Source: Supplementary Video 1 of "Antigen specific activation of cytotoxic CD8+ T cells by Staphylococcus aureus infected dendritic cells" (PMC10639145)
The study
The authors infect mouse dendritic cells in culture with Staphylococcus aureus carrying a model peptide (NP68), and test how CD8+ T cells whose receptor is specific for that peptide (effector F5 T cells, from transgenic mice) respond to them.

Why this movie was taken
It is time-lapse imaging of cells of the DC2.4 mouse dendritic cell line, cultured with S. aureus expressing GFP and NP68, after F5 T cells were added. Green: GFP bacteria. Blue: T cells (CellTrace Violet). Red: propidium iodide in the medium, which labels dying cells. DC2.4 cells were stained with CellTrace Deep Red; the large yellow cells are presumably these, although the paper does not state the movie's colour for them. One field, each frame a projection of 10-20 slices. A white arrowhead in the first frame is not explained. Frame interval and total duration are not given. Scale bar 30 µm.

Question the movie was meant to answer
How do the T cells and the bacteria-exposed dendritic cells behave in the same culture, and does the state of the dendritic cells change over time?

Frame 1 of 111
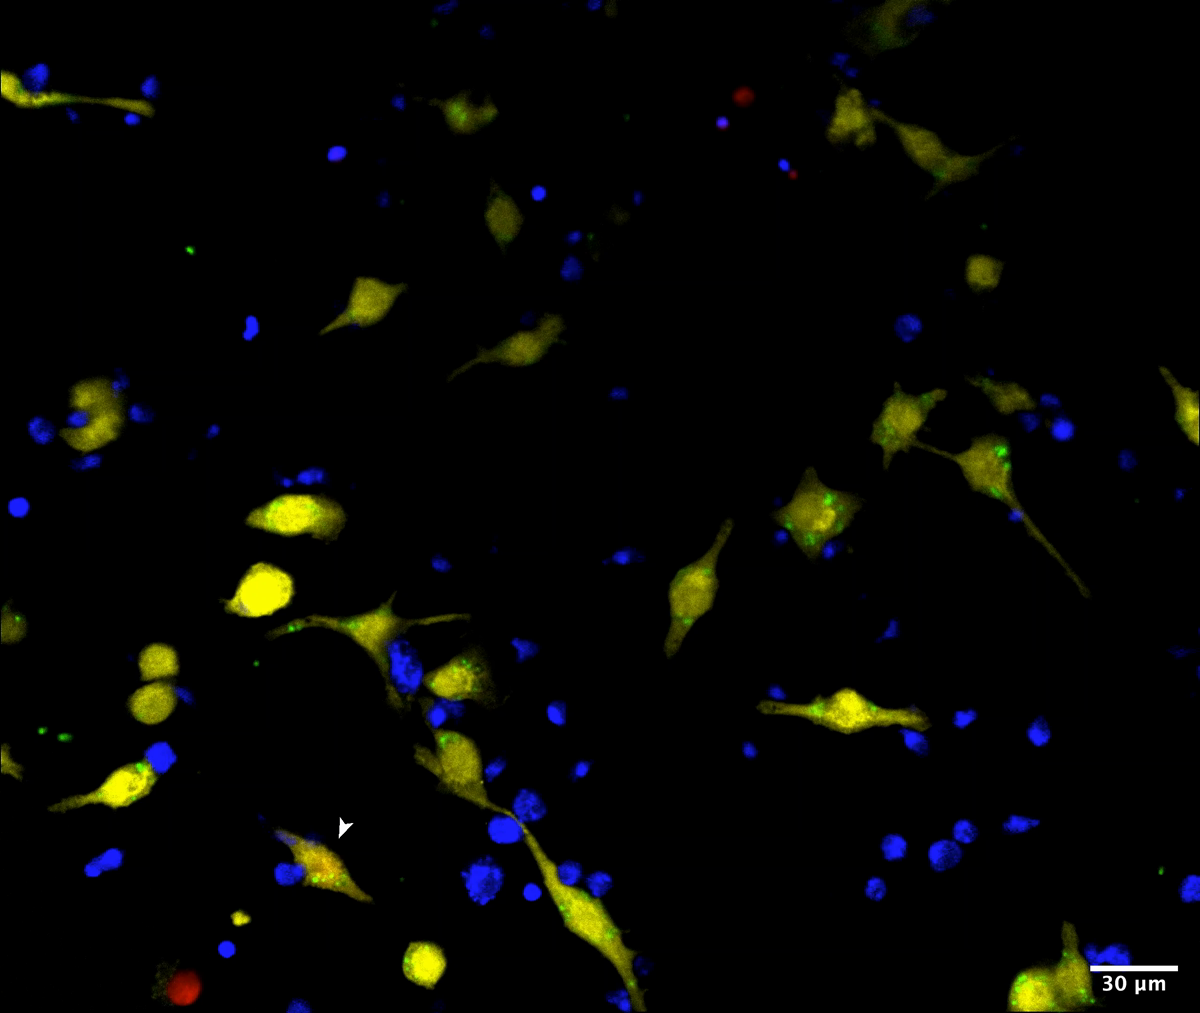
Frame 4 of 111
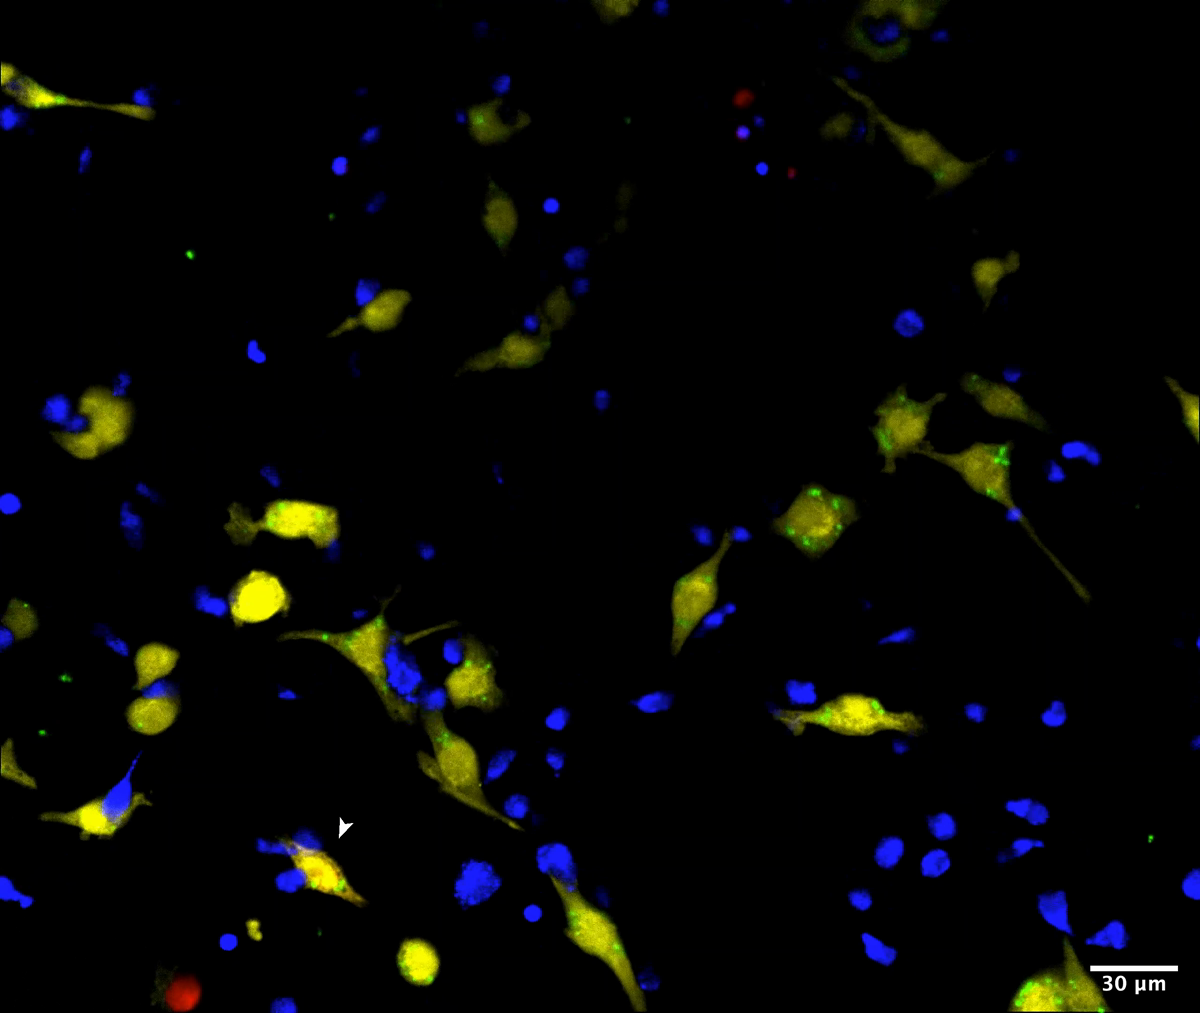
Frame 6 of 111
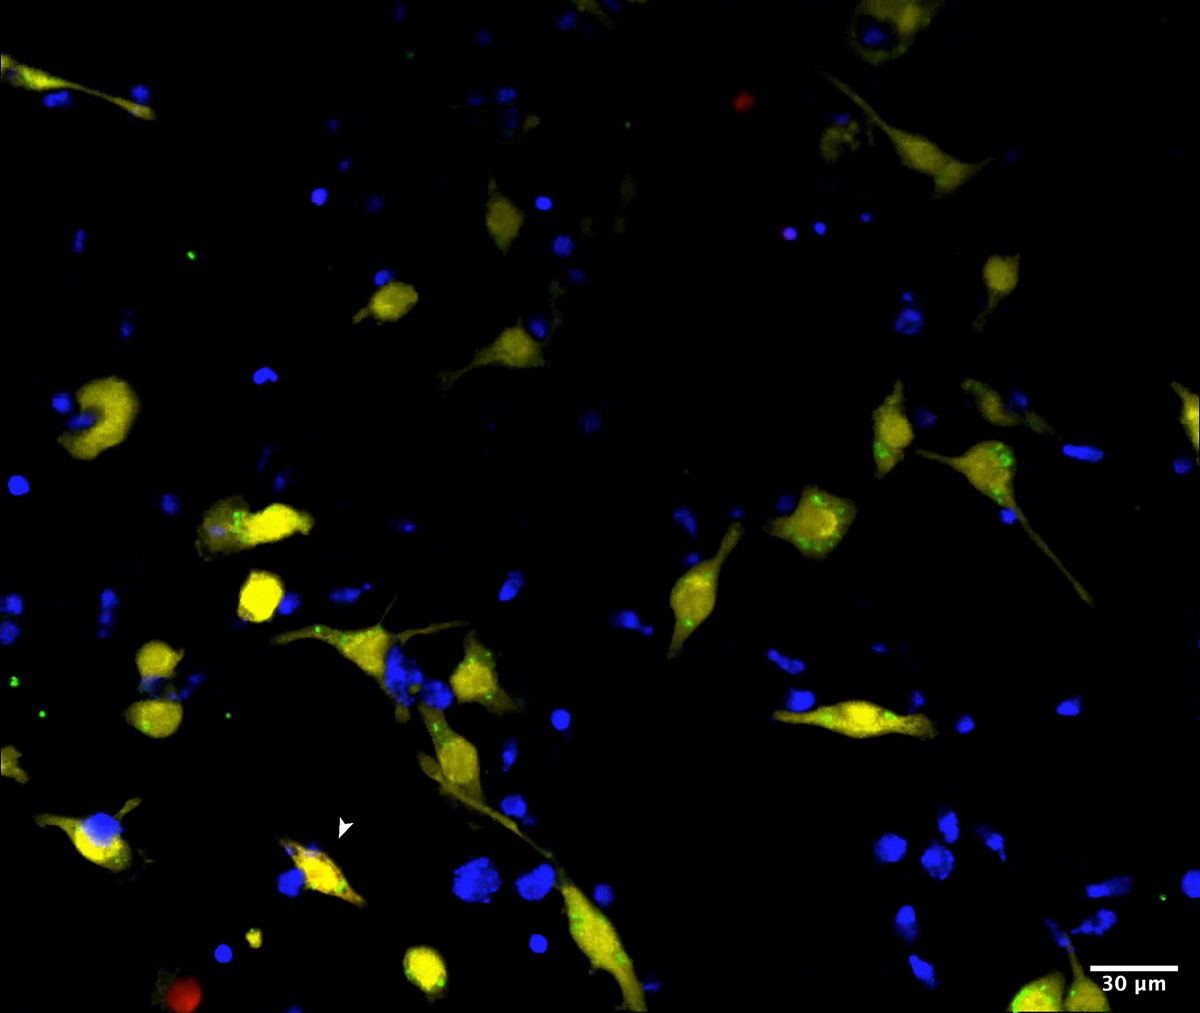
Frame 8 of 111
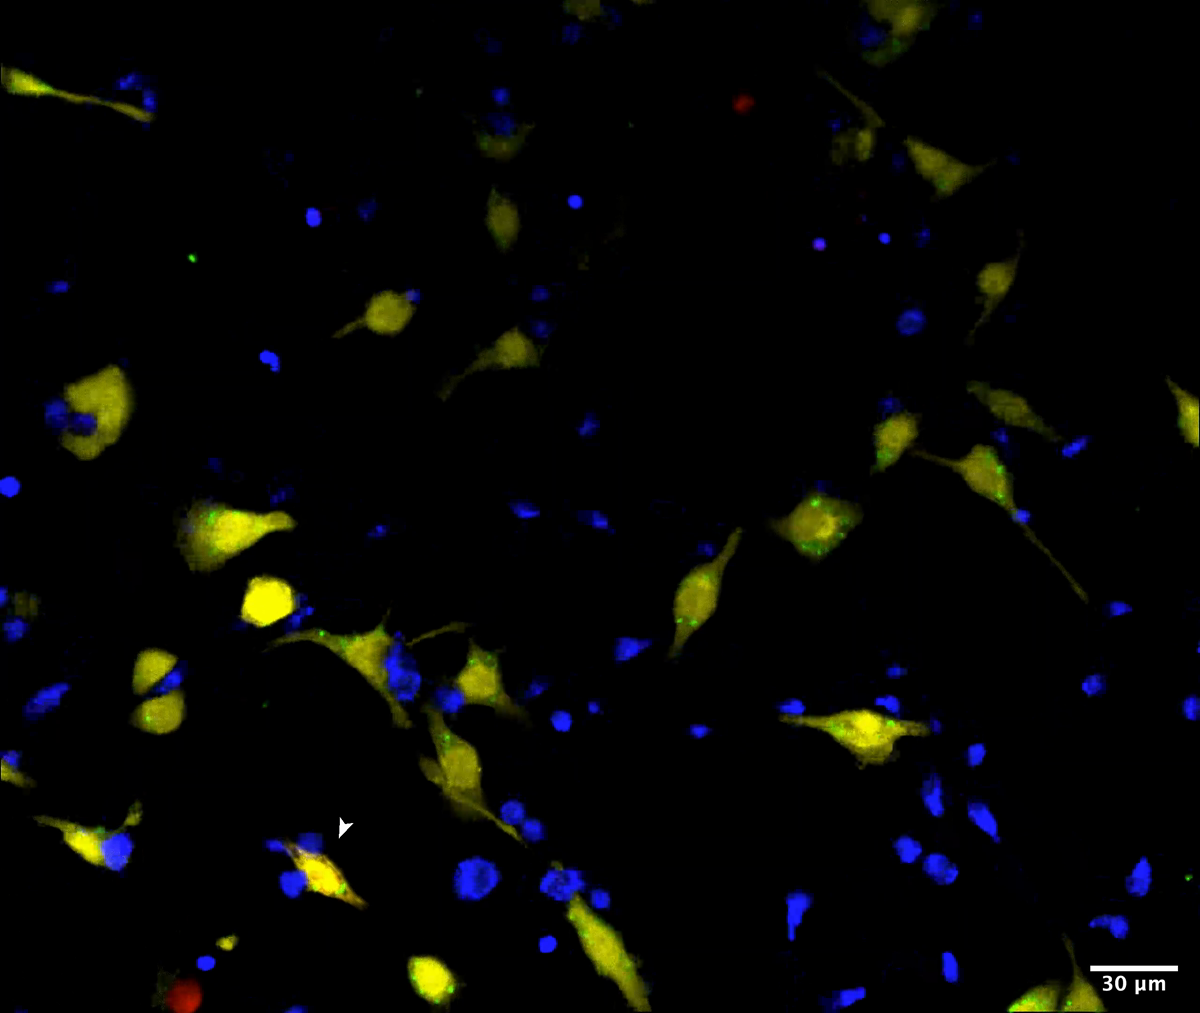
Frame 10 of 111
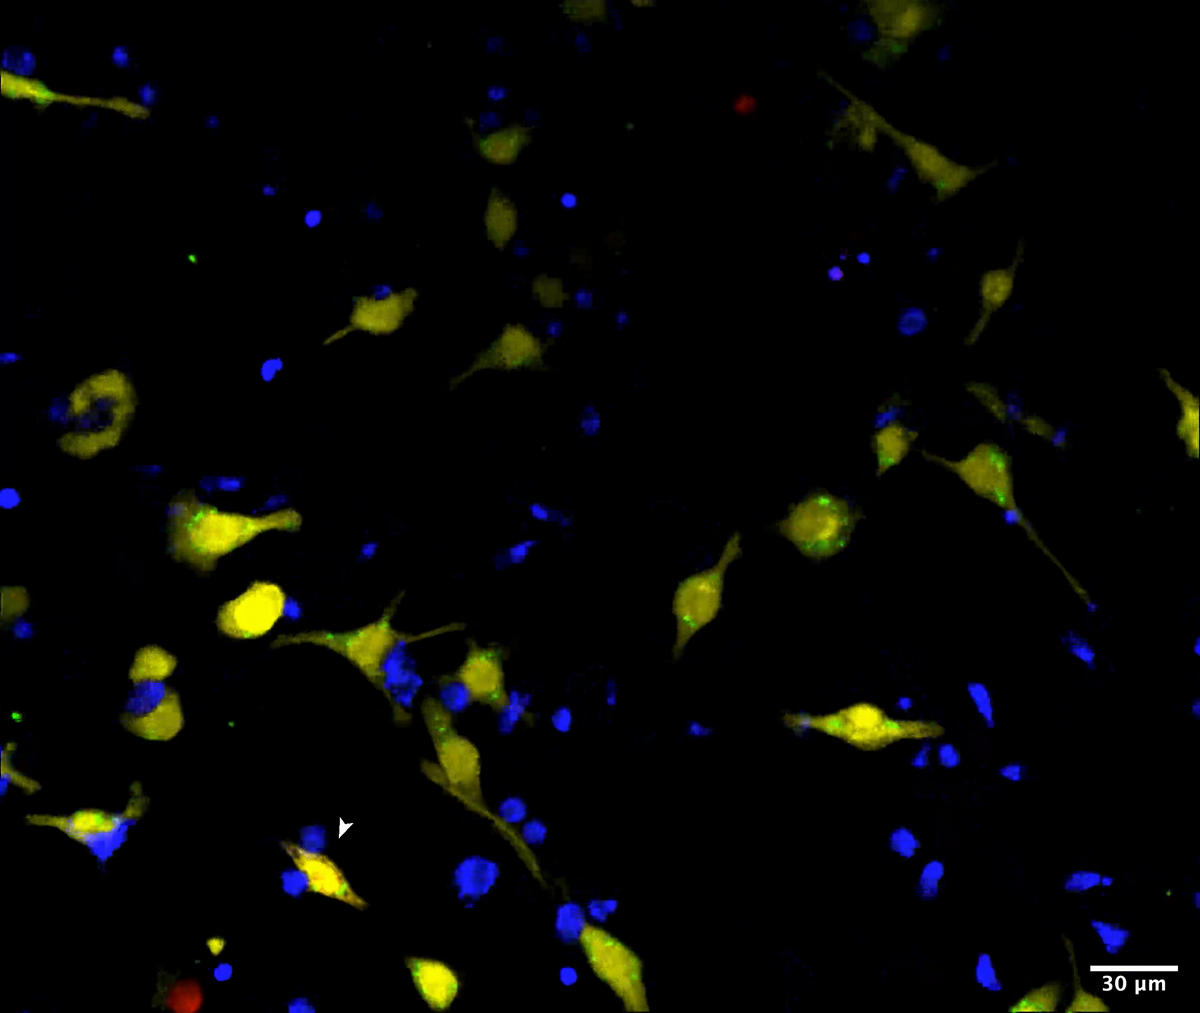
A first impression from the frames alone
A large granular T-cell-labelled body approaches the dead dendritic cell and ends up touching it. Seen: this body is clearly wider than single T cells, has a speckled outline and label, and persists throughout without dispersing. It is well separated from the arrowed cell at first, nearer from frame 21, and beside or overlapping the corpse from about frame 61 to the end. The corpse shifts along its edge late on. Inference: it could be a tight T-cell cluster, one blebbing T-cell blast, or a phagocyte with little dendritic-cell tracer that has filled with T-cell material and is approaching a corpse. The last would mean an unrecognised scavenger in the culture. My earlier notes simply called it a clump.

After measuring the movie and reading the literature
A large blue cell parks beside a corpse
One large cell carrying the T-cell dye moves about 30 µm to a dead dendritic cell and stays beside it without visibly eating it; it is probably a big cell added along with the T cells, and the largest step of its approach falls in an apparent gap in the film.

What cannot be settled comes first: this film has no lineage marker, nuclear stain or depth, and no second movie, so the identity of the body and the cause of its approach are untested. Everything below is one body and one corpse.

The body is real. It is the largest compact blue object in 109 of 111 frames and about 16 µm across, against about 7 µm for typical blue cells. In 32 inspected frames it keeps one outline, with granular label on one side and a smooth dim oval on the other. That looks like a single cell with an off-centre nucleus, though the nucleus is inferred. T cells that touch it around frames 68-72 leave again.

It does come to lie beside the arrowed cell. The gap falls from about 31 µm before death to under 2 µm, and stage drift does not explain this. From frame 59 it is within 2.8 µm in 41 of 46 measurable frames, but within 1 µm in only 15, so lasting contact is not shown.

Whether it was attracted is open. Against a chance meeting, 10 of 12 steps between frames 21 and 58 point at the corpse (p = 0.0004 for independent steps). But one persistently crawling cell could do this by luck, it already headed roughly that way before the death, and once alongside its steps are undirected. Moreover, about half the closure occurs in the step from frame 20 to 21, when the cell also dies. Across it the dendritic-cell pattern changes as much as in roughly 15 to over 60 ordinary frames. The figure labels this step as 2 minutes while the legend gives 0-6 h. Omitted time is the simplest reading, not a proven one.

The scavenger reading is weak. The cell is fully blue at frame 1 and dims rather than fills. Its core shows corpse signal in 0 of 111 frames, by a measure that flags 531 of 6,204 other blue detections, and green puncta in 0 of 111, against 1,535 of 1,733 dendritic-cell detections. This also counts against my own lean to a myeloid cell, since a T-cell blast would look the same.

An ordinary origin is available: effectors came from five-day splenocyte or dendritic-cell co-cultures, with no later purification described, then dye, and such dyes are not lymphocyte-specific. A similar large cell lies elsewhere in the field.

All four main figures and four supplementary figures were viewed; none shows this body, and Fig. 4C crops it out. Corpse engulfment and find-me attraction are known. The modest lesson is that a blue cell need not be an F5 T cell here.

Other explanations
1. Tight T-cell cluster, about 8%. For: patchy label, lumpy edge. Against: solidity stays high in 109 of 111 frames; no T-cell-sized units resolve; visiting T cells leave. Mean projection prevents exclusion.
2. Phagocyte filled with T-cell material, about 13%. For: granular one-sided label, large size, ends beside a corpse. Against: fully labelled at frame 1, never brightens; no T cell seen swallowed; no corpse signal in its core in 111 frames. Uptake before filming is not excluded.
3. Unstained DC2.4 cell with T-cell label, about 4%. Against: no yellow and no green puncta.
4. Stage drift or passive debris movement: rejected as sole cause; drift in x is opposite and displacement survives correction. Corpse collapse/shift does contribute at frame 21.
5. Attraction to the corpse (separate from identity), about 20%. For, and against my 'chance neighbour' reading: 10 of 12 steps at frames 21-58 point towards it, p = 0.0004. Against: that null assumes independent steps, and one persistent crawler with a heading within 17 degrees has roughly a 1 in 10 chance; the body already headed within 22 degrees before the cut; roughly half the closure lies in the abnormal step; another blue object is within 8 px of the corpse or target in 41 of 111 frames, so proximity is common here.

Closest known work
Nearest opened: PMC6796833. Same: live cells handling dead ones, by professional and non-professional phagocytes. Differs: it shows engulfment; here none is detected.
PMC8213124 (opened): apoptotic blebs attract phagocytes by chemokine find-me signals. Same: candidate cause of an approach. Differs: controlled chemotaxis assays.
PMC6446909 (opened): CellTrace-type dyes label cell protein generally, not only lymphocytes. Supports direct staining; says nothing of this preparation.
Not opened: PMC7612538 (live corpse clearance in Drosophila, abstract); PMC8410835 (CTL additive killing, abstract).
What is left as new: only an unremarked large dye-bearing cell that stays beside a killed dendritic cell in this assay, n=1. Searches found no report of the same thing; that is weak evidence of absence.

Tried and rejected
Drift as sole cause. Exchanging T-cell cluster (none resolved). Progressive filling with T-cell label (blue falls). Uptake of corpse signal or green bacteria into the core (0 of 111 frames; measure works on overlapping blue objects and on dendritic cells; the outer 5 px is excluded, and overlap is a stand-in control because no true engulfment event was available). Single-cell landmarks for drift wandered, so masked phase correlation was used. Pure chance wandering is not cleanly supported: the frame 21-58 heading test came out against it, with the persistence caveat.

